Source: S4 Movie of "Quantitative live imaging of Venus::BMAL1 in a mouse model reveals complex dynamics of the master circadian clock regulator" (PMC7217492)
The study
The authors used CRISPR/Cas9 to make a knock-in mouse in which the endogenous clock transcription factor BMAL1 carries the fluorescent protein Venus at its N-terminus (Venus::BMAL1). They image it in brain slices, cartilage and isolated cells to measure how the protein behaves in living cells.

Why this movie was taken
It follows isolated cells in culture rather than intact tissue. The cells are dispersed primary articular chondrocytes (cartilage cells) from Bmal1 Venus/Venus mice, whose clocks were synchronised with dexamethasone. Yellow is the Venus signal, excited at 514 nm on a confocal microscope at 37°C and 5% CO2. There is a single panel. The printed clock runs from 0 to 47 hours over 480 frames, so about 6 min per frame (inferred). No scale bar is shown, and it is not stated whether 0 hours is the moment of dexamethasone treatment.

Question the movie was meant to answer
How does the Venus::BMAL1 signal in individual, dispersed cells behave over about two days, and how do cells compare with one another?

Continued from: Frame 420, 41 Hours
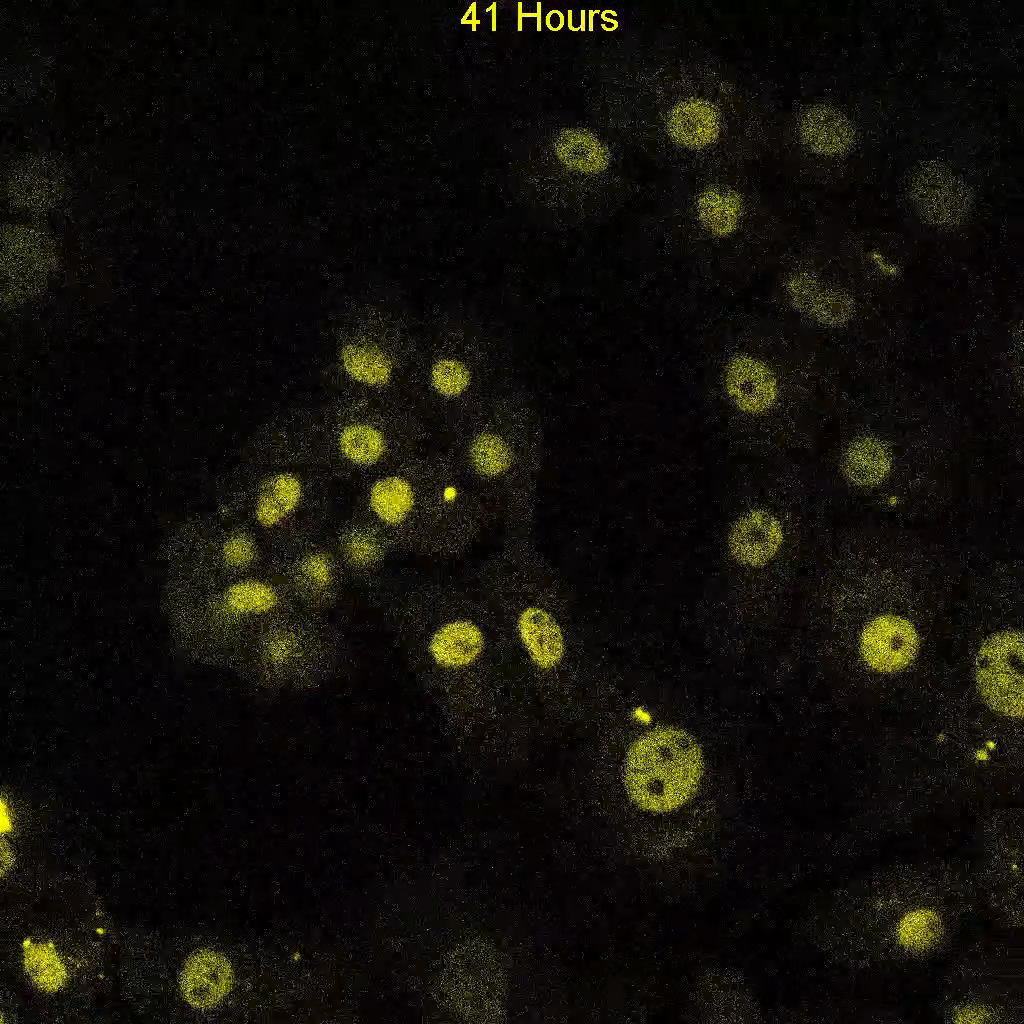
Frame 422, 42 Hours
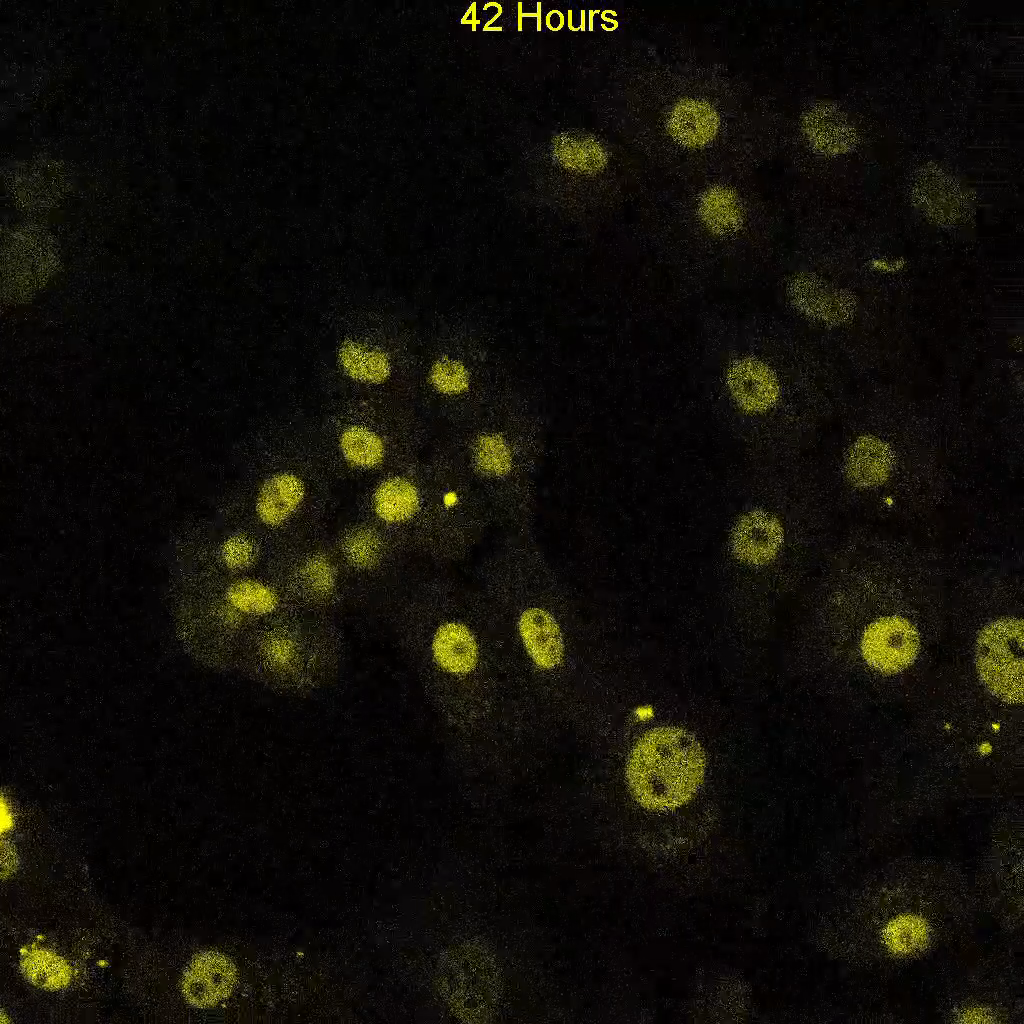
BMAL1 stays nuclear at essentially the same level in almost every chondrocyte. Only about 12 minutes separate these frames, too short to judge a circadian trend, so the small differences in brightness and nucleolar detail cannot be read as clock output.

What changes is mechanical. The left nucleus of the pair below the ring goes from a sideways to an upright oval within the first few minutes and shows one clear nucleolar hole, without an obvious change in signal. The cell's cytoskeleton probably turned or reshaped it, as in other crawling cells here. The notched nucleus on the ring's left side broadens into a smoother oval, again without clear gain.

The solitary chondrocyte at the right edge has slowed its exit and shifts mainly upward along the border. Its granules follow, but one moves farther than the other. Their changing spacing fits separate organelles, such as lysosomes, carried within the same cell.

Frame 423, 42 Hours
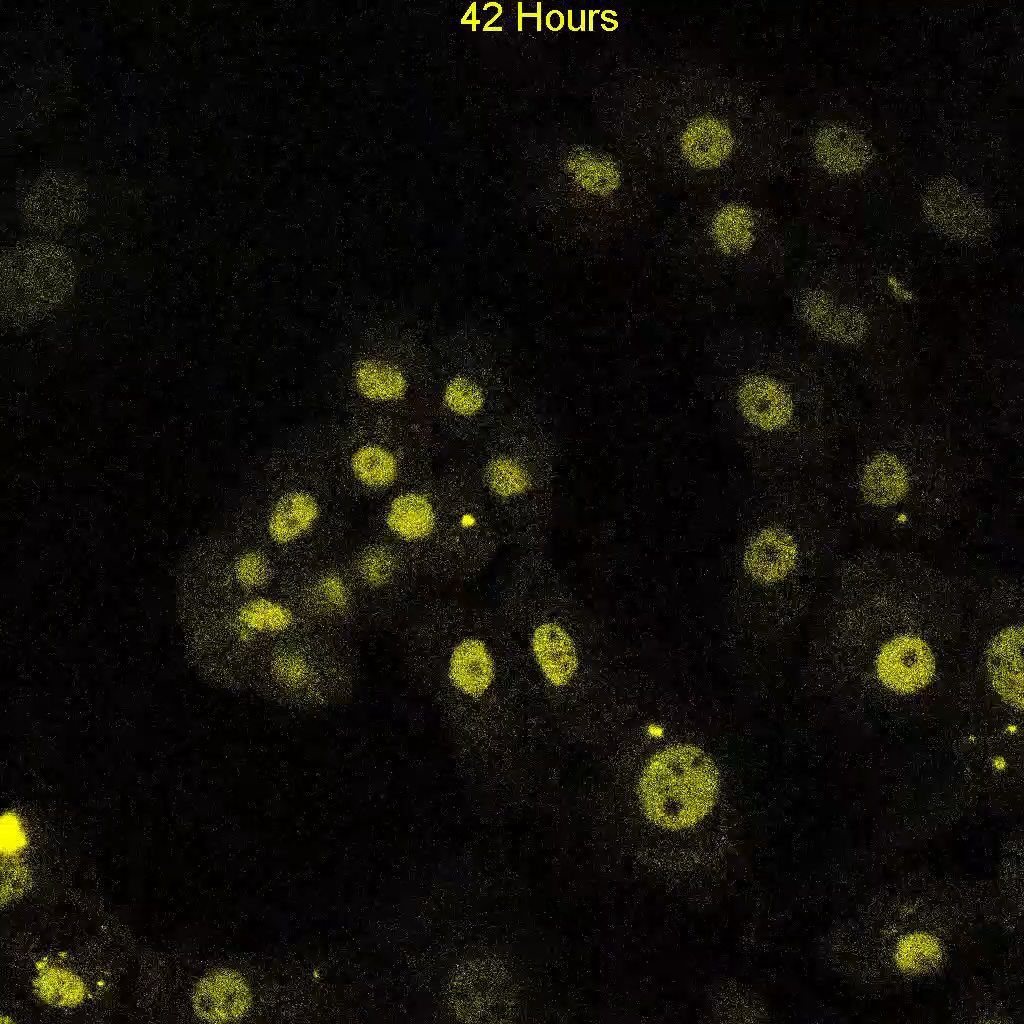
BMAL1 stays nuclear and essentially unchanged across these chondrocytes, within the same clock hour. Every group and the loose bright bodies move together by nearly the same amount, so this is a stage shift rather than coordinated migration. The cells' relative positions barely change, and the frames carry no information about clock phase.

Beneath the shared shift, small mechanical changes continue. The nucleus on the ring's right side goes from an upright to a more sideways, angular oval, and one in the upper group gains a notch on its side. Neither clearly gains signal. Cytoskeletal forces probably turn or indent them within minutes, as in other cells here, and such shape changes can occur without a change in BMAL1.

The solitary chondrocyte at the right edge still drifts slightly upward relative to its neighbours, although the stage shift hides more of it. Its granules again change their spacing, which supports separate, mobile cargo such as lysosomes.

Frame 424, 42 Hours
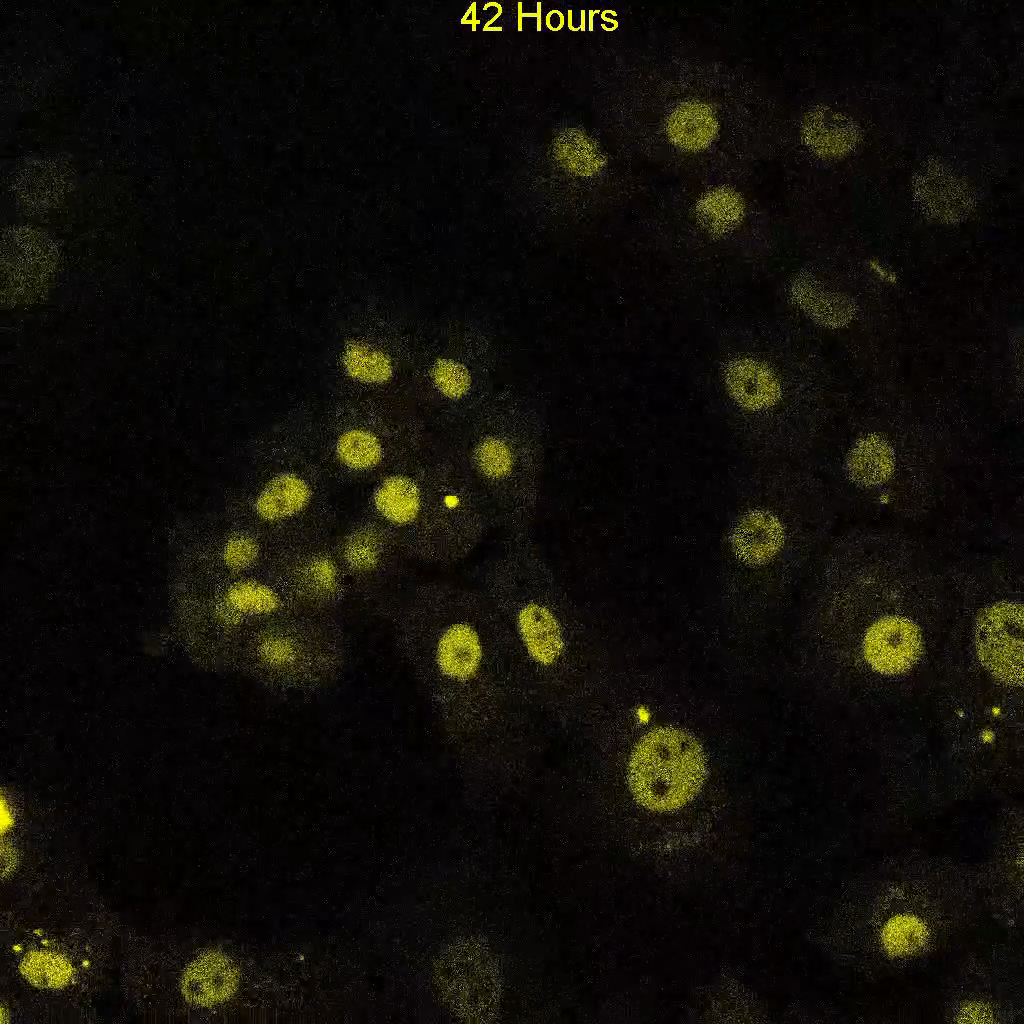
BMAL1 remains nuclear at essentially the same level in these chondrocytes, still within the same clock hour, so the interval again says nothing about clock phase. Nearly every nucleus and bright body moves by the same amount in the same direction. That is another stage shift, which also brings a nucleus into view at the lower right edge, so it should not be read as a new or migrating cell.

The small nuclear deformations noted last time now partly reverse. The notched nucleus in the upper group becomes rounder, and the angular one on the ring's right side becomes a smoother oval, neither with a clear change in signal. The indentations were therefore brief, as expected if fluctuating cytoskeletal forces press on or turn a pliable nucleus. The oval nucleus on the ring's left also tilts further sideways.

The chondrocyte at the right edge and its granules shift slightly more than their neighbours, so it is probably still creeping along the border.

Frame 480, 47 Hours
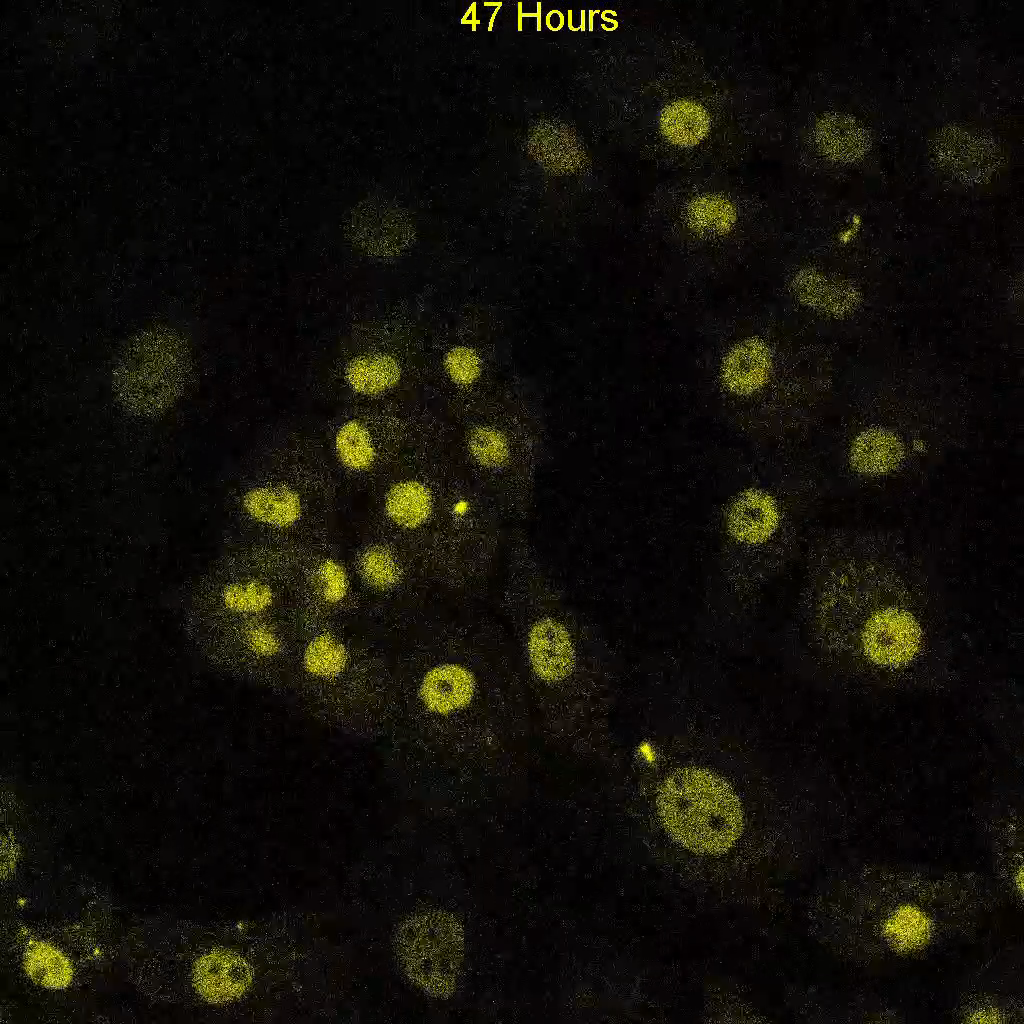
BMAL1 stays nuclear to the end, but neighbouring chondrocytes change in opposite directions, so the last five hours show no further shared rise or fall. Several hazy lower-ring nuclei become brighter and better defined, and the faint nucleus at bottom centre regains nucleolar holes, so improved focus probably contributes to these gains. The largest nucleus below the ring instead dims gradually as it broadens, its holes still visible. Flattening would spread similar protein over a wider area, though bleaching or some loss of BMAL1 remains possible.

At the ring's lower left, one nucleus fades to haze late while another emerges beneath its neighbour, as expected of stacked cells sliding apart.

The two faint left-hand cells travel steadily toward the ring, outpacing the grouped cells and staying dim. The right-edge chondrocyte leaves by about 44 hours.

Over two days the population therefore shows two shared rises about a day apart, one large from about 5 to 12 hours and one small from about 29 to 31 hours, on top of larger private changes within single cells. That is consistent with a low-amplitude circadian rhythm, but less than two cycles, in a single optical plane, cannot confirm it.

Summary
In mammalian cells, BMAL1 pairs with CLOCK to drive *Per*, *Cry* and *Rev-erb*, whose products feed back on BMAL1's activity and transcription, making a loop of about 24 hours. In these dexamethasone-synchronised chondrocytes, Venus::BMAL1 stays concentrated in interphase nuclei and largely excluded from probable nucleoli for all 47 hours.

Most nuclei dim by 15–20% over the first 5 hours, then rise together by about 40–50% until 12–14 hours and hold a plateau. A second, smaller shared rise follows, about 10% at 29–31 hours and nearly 20% from 28 to 37 hours, with a slight fall afterwards. Private changes are larger, as nuclei flatten, pack, turn or leave focus.

Groups migrate and rearrange throughout, while solitary cells cross open space about ten times faster. One upper-ring cell divides just after 19 hours, dispersing BMAL1; its daughters' nuclei match its concentration by about 22.5 hours. A second, dimmer cell divides at about 26 hours. The largest nucleus travels from the upper group to below the ring, brightening from 29 to 38 hours.

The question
The movie answers this partly. Every trackable chondrocyte keeps nuclear BMAL1, and levels differ severalfold between cells. Brightness rank largely persists over about 15 hours but only weakly over 30.

BMAL1 probably cycles at low amplitude. The two shared rises begin about 24 hours apart. Among 19 nuclei followed nearly throughout, the detrended median swings about 7% either side of its mean with a best period near 25 hours, more than when the same traces are shifted randomly in time. Nuclear edges are no sharper during either rise, which argues against focus. In lung fibroblasts carrying Venus::BMAL1, its nuclear concentration rose from 20 nM at 28 hours to 33 nM at 40 hours after dexamethasone [PMC8983044], a similar phase if 0 hours here is near treatment, which is not stated. Cells are not uniform: some drift steadily up or down. Less than two cycles in one optical plane leave the period uncertain, and manually checked tracks and z-stacks are needed.

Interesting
First, BMAL1 disperses through the dividing cell and returns to the daughters' nuclei within about three hours. In a companion movie of one dividing chondrocyte, signal summed over the cell and its surroundings dips by less than a tenth, so most BMAL1 is probably inherited. It may carry clock state through division. Whole-cell z-stacks with a DNA marker, and blocking translation after mitosis, would separate inheritance from synthesis.

Second, single nuclei change brightness by packing: one squeezed nucleus shrank by a quarter and brightened by a quarter between 12 and 14 hours with its total unchanged. Across the field, area predicts brightness only weakly, so cells also differ in BMAL1 itself or in nuclear height. Z-stacks with an inert nuclear fluorophore, on soft and stiff substrates, would test mechanical effects.

Third, the fastest migrants are often faint, solitary cells. One later became nearly as bright as its neighbours, so faintness is not fixed and may reflect height or focus. I have low confidence, with few cells. Tracking at controlled density, followed by staining for SOX9 and collagen II, would test whether they are less differentiated.

